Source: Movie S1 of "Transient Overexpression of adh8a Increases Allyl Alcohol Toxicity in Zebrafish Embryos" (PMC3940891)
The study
The authors ask whether the capacity of zebrafish embryos to metabolise allyl alcohol, an industrial chemical, affects how they respond to it. In mammals, alcohol dehydrogenases convert allyl alcohol to the reactive compound acrolein. The authors inject mRNA for candidate zebrafish alcohol dehydrogenases into one-cell embryos and then expose the embryos to the chemical.

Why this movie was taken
It follows embryos injected with adh8a mRNA during exposure to 5 mg/L allyl alcohol, in a 24-well plate with 2 embryos per 2 ml. Two embryos are in a single field; there is no untreated or control-injected embryo in view. Imaging is greyscale bright field with a 5x objective on an inverted microscope at 26 °C; there is no fluorescent marker. One frame was taken every 20 min for about 20 h; the printed clock (h:min:s) runs from 0 to about 19 h 20 min. The age at the first frame is not stated for this movie; exposures of injected embryos in the study began no earlier than 8 h after fertilisation. No scale bar.

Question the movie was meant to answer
How do the appearance and development of adh8a-injected embryos proceed during exposure to allyl alcohol, and when does any change occur?

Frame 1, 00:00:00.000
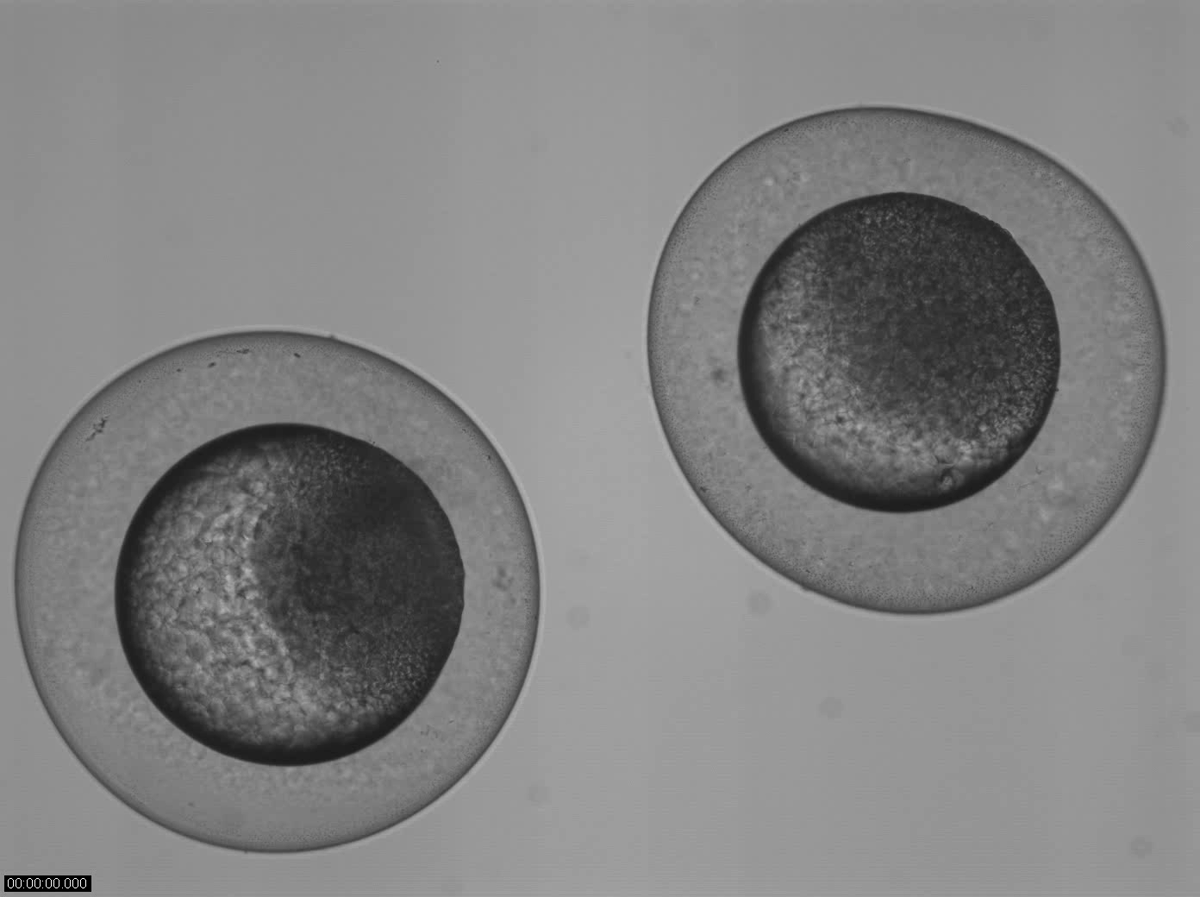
Each embryo is a single yolk cell being covered by a sheet of blastoderm cells, inside a fluid-filled chorion. During normal gastrulation, the yolk syncytial layer and enveloping layer help draw this sheet toward the vegetal pole (epiboly), while deeper cells move inward and converge to build the body axis. This movement depends on an intact cytoskeleton, cell adhesion and energy supply.

The injected adh8a mRNA should make the embryo's cells produce extra Adh8a. If that enzyme oxidises allyl alcohol, it would generate acrolein, an electrophile known to deplete glutathione and attack protein thiols (PMC5804324). The experiment therefore probes whether this added metabolic capacity makes the alcohol toxic; neither enzyme activity nor acrolein is visible here, and without a control embryo the movie alone cannot assign a later change to adh8a.

Both embryos now look intact and probably at gastrula stage: they are round, with clear surrounding fluid and no head, tail or somites. Finely granular, light-scattering material, probably blastoderm, meets a coarser, cobbled, more translucent region that is probably yolk-rich, sharply in the left embryo and more gradually in the right. The outline is slightly uneven on the granular side of each embryo, which is not clear evidence of injury. The two embryos lie at different angles, so their differing patterns need not mean different stages, and the extent of epiboly cannot be read reliably.

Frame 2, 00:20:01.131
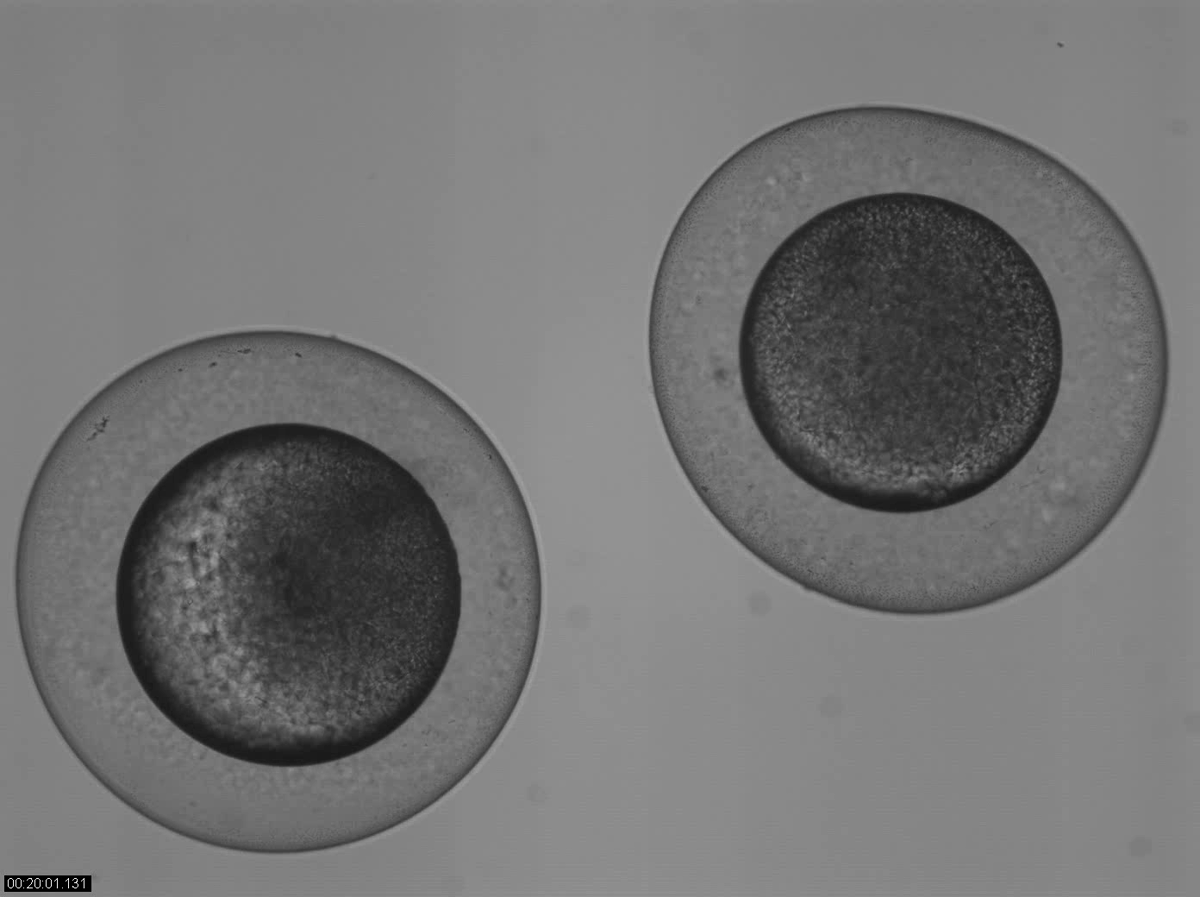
Both embryos remain intact, and the granular blastoderm is covering more of the yolk that faces us. The translucent yolk-rich region falls from about 28% to 10% of the inner face of the right embryo, leaving a thin rim, and from about 39% to 30% in the left one, where the boundary also becomes less sharp. In each embryo the remaining yolk-rich zone stays on the same side as before, as expected if the sheet is advancing.

In normal embryos the margin advances only some 10-15% of the way per hour, so 20 minutes of epiboly seems too little for the whole shift, at least in the right embryo. A slight tilt inside the chorion probably contributes; the small irregularity near that embryo's edge has moved outward, which fits. Early yolk clouding is another possibility, but nothing is leaking and neither embryo has shrunk. The right embryo's slightly uneven edge now looks smooth, perhaps because that stretch has turned out of profile, so this is not evidence of injury or repair.

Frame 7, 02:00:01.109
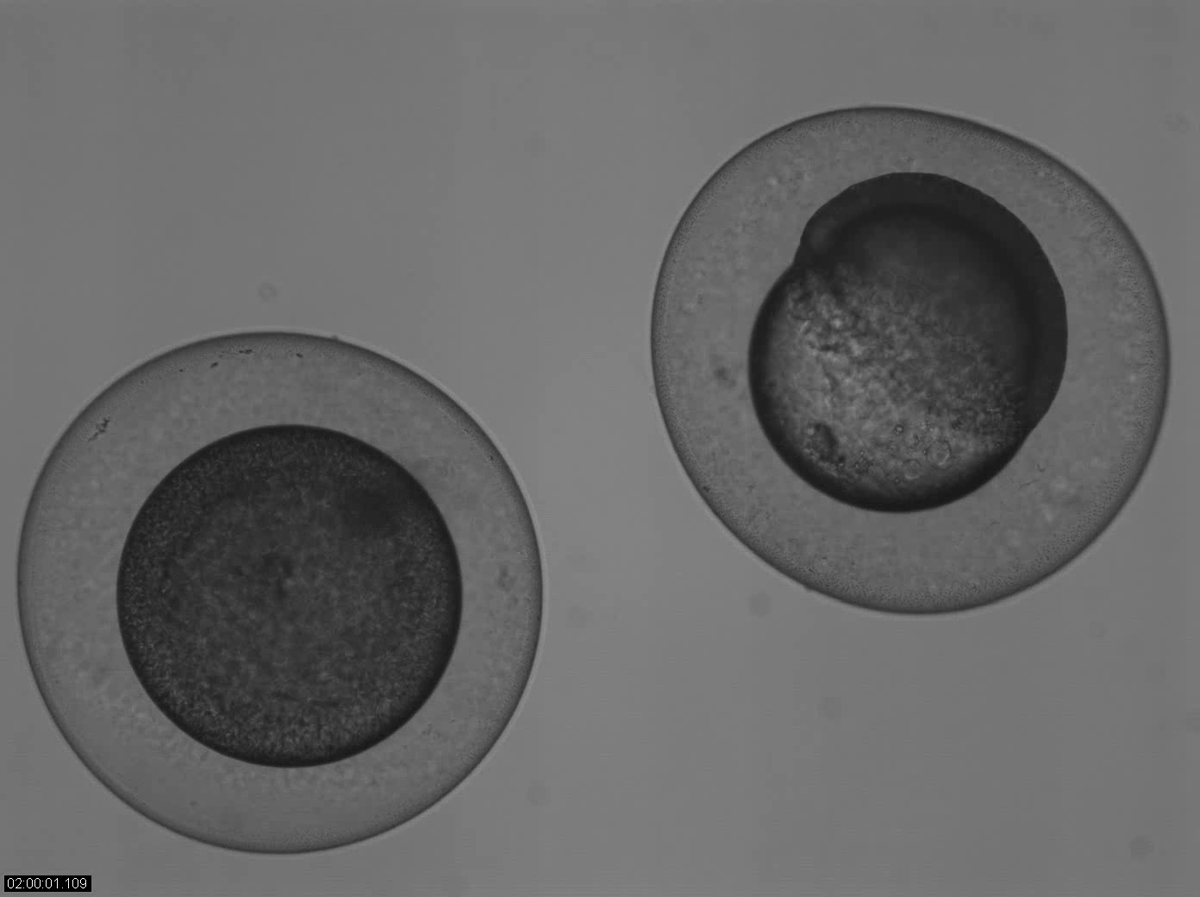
The right embryo's blastoderm is probably losing its grip on the yolk and drawing back into a thick cap, reversing epiboly. Granular material covered its whole visible face until about 1 h. Yolk-rich surface then began to reappear by 1 h 20 min, on the same side where it had been covered, a dense crescent stood out opposite it by 1 h 40 min, and by 2 h the cap meets the bare, coarse yolk at a step on both sides, with round globules visible near the yolk surface. A roll into side view could expose yolk, but alone would not turn a round outline into a stepped one. In other zebrafish embryos, blocking membrane uptake by the yolk cell makes the blastoderm arrest and retract toward the animal pole (PMC8585776), so failure of yolk-cell cortex, actin or adhesion would fit. Thiol attack by acrolein could cause it, but neither is visible. The yolk has not burst.

The left embryo stays round, and its translucent region shrank steadily and was gone by about 1 h 20 min, through epiboly, yolk clouding or turning. Two dark patches on its face do not help to decide: one continues as a smudge beyond the embryo's edge, so it probably lies on the chorion or dish, and the central one keeps changing shape.

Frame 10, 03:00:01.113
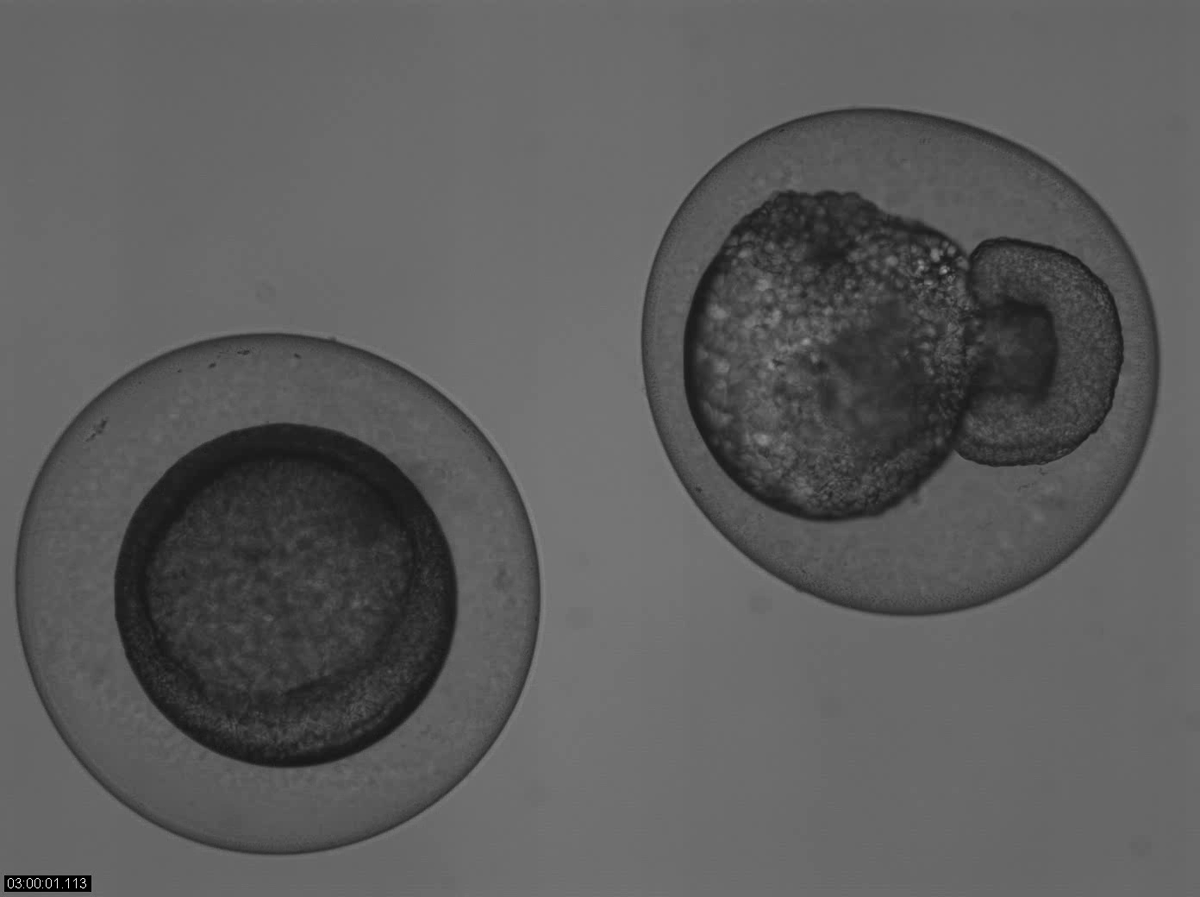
The right embryo's blastoderm is now retracting quickly, confirming the reversal of epiboly and ruling out a simple roll. Its margin drew back further by 2 h 20 min. By 2 h 40 min it had pinched in, leaving the blastoderm as a thick-walled cup over a plug of yolk, and by 3 h that plug had narrowed while the exposed yolk lobe had enlarged, which fits yolk being squeezed out. Constriction at the margin probably nips the neck, with release of epithelial tension helping the recoil, so the blastoderm or the yolk cortex at its edge may still be contractile rather than passively dead. Similar shapes are known: in betty boop mutants an early actin constriction at the margin bursts the yolk (PMC2652113), and in embryos with blocked yolk-cell endocytosis retraction and constriction precede bursting (PMC8585776). The yolk's outline turns bumpy only by 3 h, suggesting that its cortex is failing after the margin let go; no obvious spill is visible.

The left embryo develops a dense rim that appears by 2 h 20 min, sharpens by 2 h 40 min and is broader on one side by 3 h, at unchanged diameter. This may be a thickening blastoderm seen end-on, like the right embryo's earlier crescent but later; normal tissue thickening or a slight tilt is not excluded.

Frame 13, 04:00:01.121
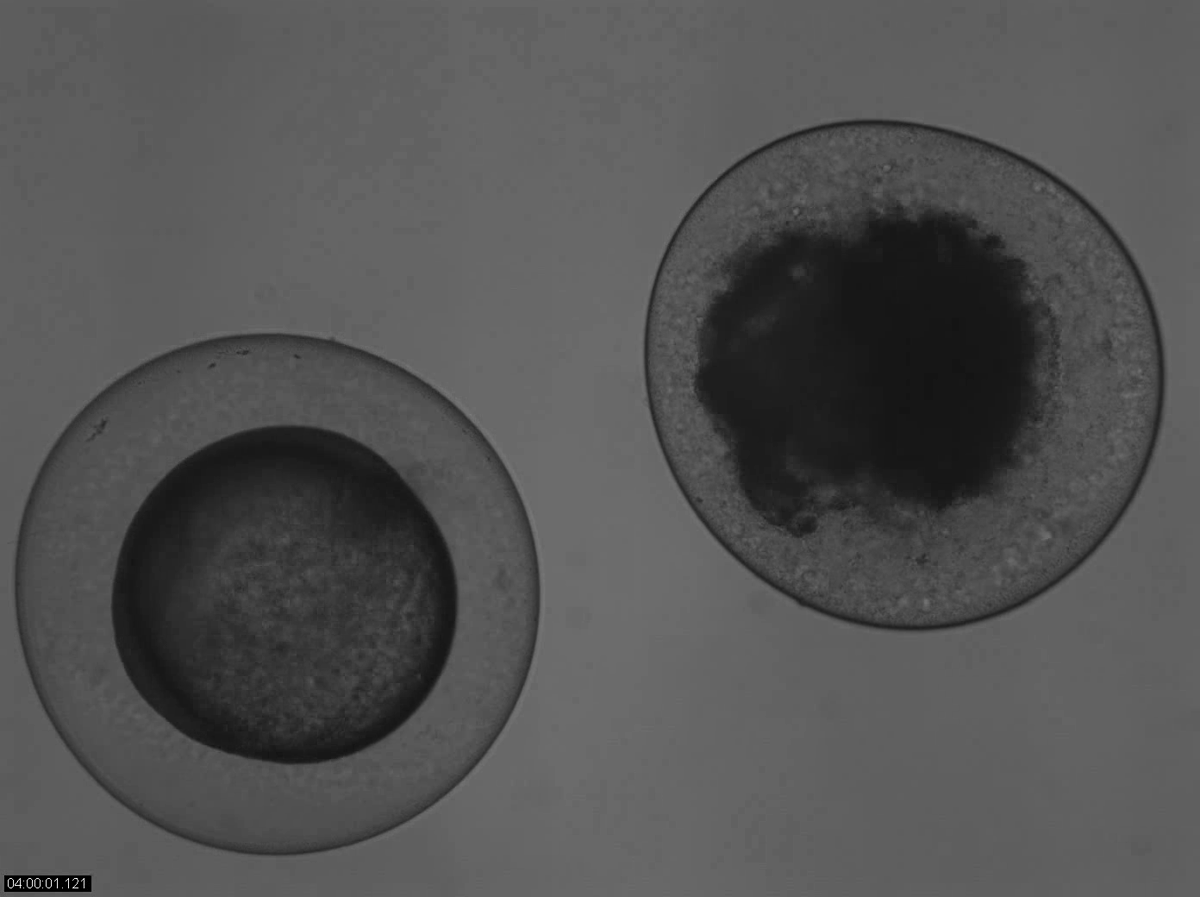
The right embryo's yolk cell has ruptured, ending any chance of recovery. By 3 h 20 min globules are spilling into the perivitelline fluid, while the pinched neck has given way and the blastoderm has slackened from a constricted cup into a broad, loose crescent. Its contractile margin has therefore probably failed along with the yolk membrane. An opaque mass appears first within that crescent, then spreads through both lobes by 3 h 40 min and merges by 4 h. This is coagulation: yolk proteins probably precipitate once mixing with dilute fluid upsets their ionic environment. The blastoderm fades to a faint remnant, probably as its cells lyse, although opaque yolk may hide some. The chorion stays intact and retains the debris.

The left embryo remains closed and is probably turning inside its chorion. Its even rim slides off centre into lopsided shading, and a shallow shoulder on its outline travels part of the way round the edge between 3 h 20 min and 4 h. Turning would bring a locally thicker part of the blastoderm into profile, which weakens my uniform-thickening reading; nothing is pinched or exposed as it was in the neighbour.

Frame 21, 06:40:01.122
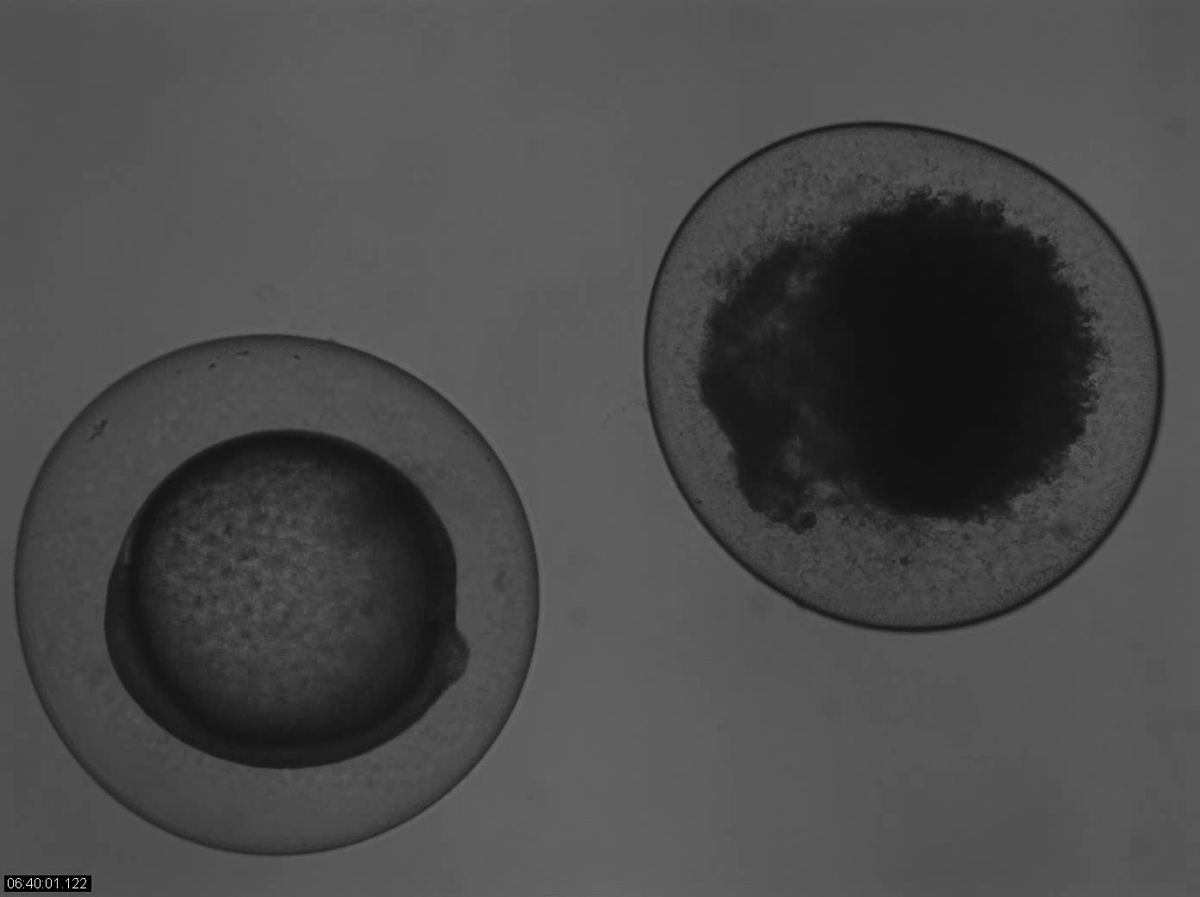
The left embryo is probably still alive and building its body axis, more than four hours after its neighbour began to fail. A band of tissue now wraps one side of the yolk, ending in a broad thickening at one end and a compact knob at the other, probably head and tail bud. A low bump appears on the outline at 4 h 20 min and travels about 40° round the yolk by 5 h, while the broad thickening shifts the same way, so the embryo was turning and bringing its axis into profile. The bump is nearly lost from profile until 6 h, and a sharp knob projects from about the same place at 6 h 20 min. Convergence and extension, which gather cells toward the dorsal side and lengthen the axis, would produce this shape.

The yolk is neither pinched nor leaking, which also speaks against the neighbour's kind of failure. The axis looks short, perhaps from tilt or delay, and no somites are resolved, so normal development is not established.

The dead embryo's main coagulated mass swells until about 5 h 20 min, probably as precipitating yolk spreads and takes up fluid, then begins to draw in slightly. The same exposure has thus given different outcomes, perhaps through unequal mRNA dose or embryo quality.

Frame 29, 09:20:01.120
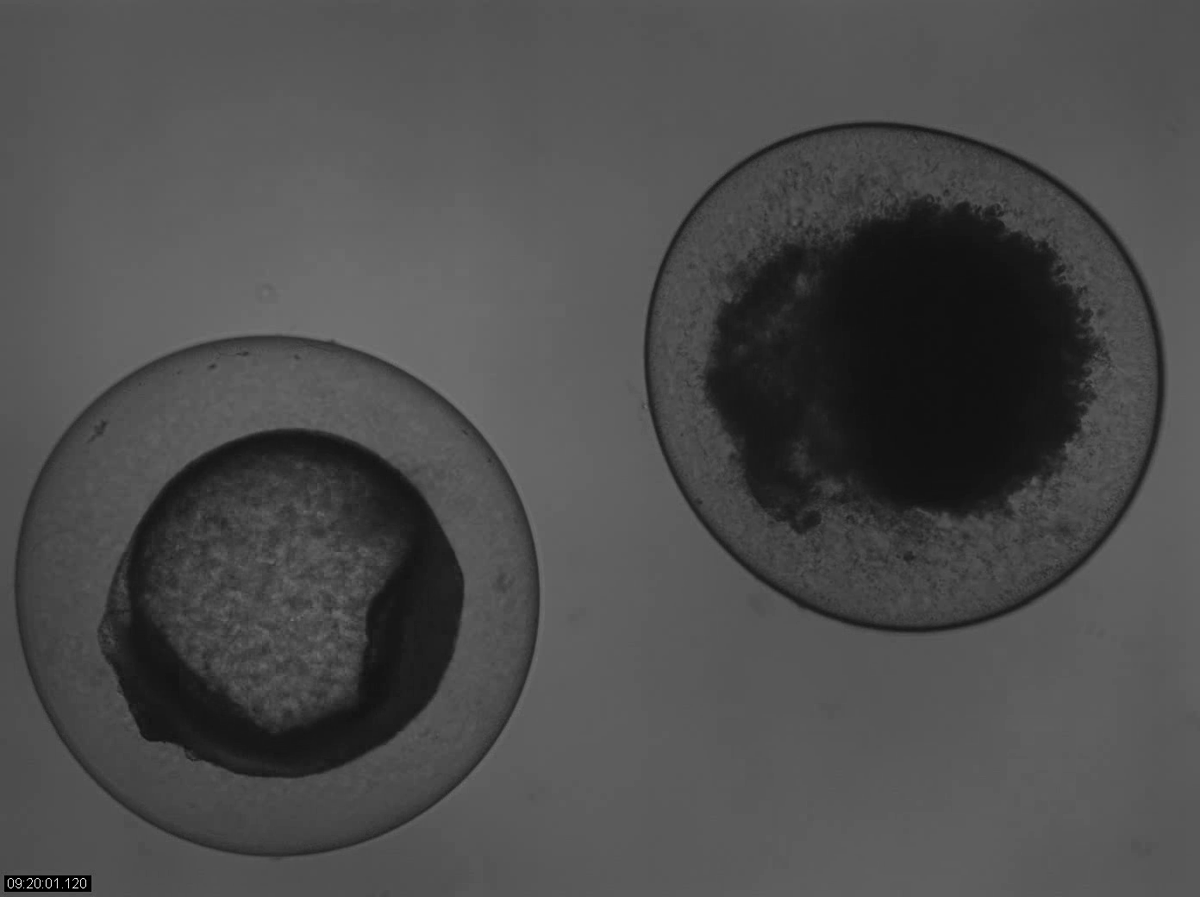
The left embryo's body axis is probably failing. At first the presumed tail bud moves about 20° farther round the yolk by 8 h, more than the presumed head end slips back, so the axis may have lengthened a little or rolled. But the bud never lengthens into a tail: by 7 h 40 min it has broadened into a blunt shoulder, and by 8 h 20 min it has merged into a thick, angular mass. From then the tissue presses into the yolk, turning its round inner border into straight edges and, by 9 h, a notch. Contraction or compaction of dying axial tissue would fit, as would swelling. After 8 h 20 min the area of dark tissue grows by roughly 40% while the surrounding fluid keeps its brightness, suggesting cell death, which commonly makes embryonic tissue opaque.

At the presumed head end, a thin-walled clear space widens between tissue and yolk, perhaps where the surface epithelium lifts, and by 8 h 40 min the outer edge nearby is lumpy, as if cells are detaching. Turning could alter the profile but would not readily explain all this.

The yolk stays translucent and closed, so this is not yet the neighbour's rupture. My contrast of outcomes now looks more like a difference in timing and route. The dead embryo's mass only shrinks slightly.

